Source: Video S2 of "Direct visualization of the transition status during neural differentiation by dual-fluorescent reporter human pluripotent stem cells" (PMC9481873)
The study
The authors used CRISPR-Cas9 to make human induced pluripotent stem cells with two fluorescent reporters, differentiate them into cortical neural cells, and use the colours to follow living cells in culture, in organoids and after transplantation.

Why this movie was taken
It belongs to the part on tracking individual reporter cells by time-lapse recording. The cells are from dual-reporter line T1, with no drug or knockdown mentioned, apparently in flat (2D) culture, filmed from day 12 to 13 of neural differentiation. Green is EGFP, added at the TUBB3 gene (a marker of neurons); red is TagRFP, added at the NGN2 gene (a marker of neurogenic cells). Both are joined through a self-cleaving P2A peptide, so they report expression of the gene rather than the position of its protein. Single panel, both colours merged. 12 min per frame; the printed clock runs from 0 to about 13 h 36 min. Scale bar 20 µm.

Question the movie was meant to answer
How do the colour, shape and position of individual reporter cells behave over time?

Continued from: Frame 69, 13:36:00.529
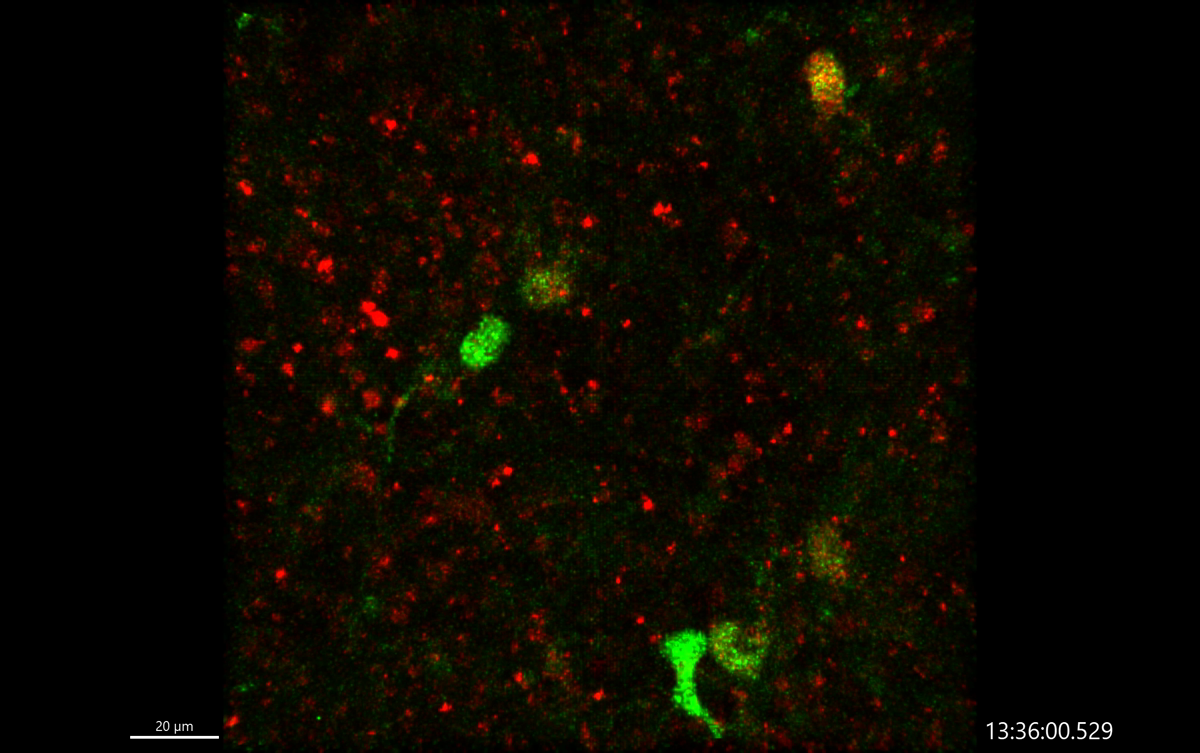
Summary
NGN2 drives commitment to neurogenesis and TUBB3 marks the neuron that follows, so TagRFP and EGFP place cells along one path. The EGFP-rich neuron translocated its soma about 90 µm along one leading process in 13.6 h, averaging nearly 7 µm/h: about 4 µm/h until 3:12, and roughly twice that after 6:12. Front swelling, advance and rear release often followed in sequence (5:36–7:00). The second neuron drifted slowly, about 3 µm/h from 1:36 to 9:48, then moved about 30 µm by 13:36. Cells carrying TagRFP remodelled repeatedly: the TagRFP-rich cell formed a crescent (4:00) and a spindle (5:36), then lost that polarity. A dual-reporter cell reversed direction (8:48) and apparently attached to the first neurite (9:12). Another cell fragmented from 1:12–1:36, probably by apoptosis.

Beneath these fast changes the reporters drifted slowly. The TagRFP-rich cell's EGFP-to-TagRFP ratio rose from about 0.2 at the start to 0.4 by 4:48, 0.6 by 7:48 and about 0.7 at the end, mostly through added EGFP. The contacting dual-reporter cell's ratio roughly doubled, partly because TagRFP fell.

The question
Partly answered. Shape and position are clear: EGFP-rich neurons keep one leading process and travel along it, whereas cells still carrying TagRFP change processes and direction (0:00, 3:12, 6:12, 9:48, 13:36). Reporter change is gradual. In the TagRFP-rich cell the EGFP gain was under way while it polarised (3:12–4:48) and continued after it lost that polarity, so colour and shape did not change in a fixed order. This fits NGN2-to-TUBB3 progression. A second TagRFP-rich cell at the field edge showed no such gain while in view up to 5:36, which argues against a purely optical cause, but two other dual-reporter cells also rose by roughly a third to two thirds, so focus, TagRFP bleaching and reporter persistence could contribute. No cell completes a TagRFP-only to EGFP-only conversion, and too few cells are visible to link colour firmly with behaviour.

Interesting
First, the neurons move in a front-then-rear cycle, suggesting nuclear pulling followed by release of rear adhesions. In other cortical neurons, swelling of the proximal leading process is followed by nuclear movement (PMC5532600). I am fairly confident of the cycle, less so of the mechanism. Nuclear and centrosome labels, with blebbistatin or dynein inhibition, would test it.

Second, polarity looks reversible while TagRFP remains substantial: an apparent rear became the front at 8:48. Stable polarity may come only later in the transition. My confidence is moderate, given few cells. Tracking many cells for several days, with calibrated reporter ratios, and reducing NGN2 would test this.

Third, the dual-reporter cell draws up to a neurite (9:12–11:48), then opens around a dark centre (from 12:12) and ends as a horseshoe (13:36). The neurite may serve as an adhesive guide, and the centre may be a vacuole or an unlabelled cell. Contact is uncertain because depth may overlap. Three-dimensional imaging with membrane and nuclear dyes, plus N-cadherin blocking, would help.

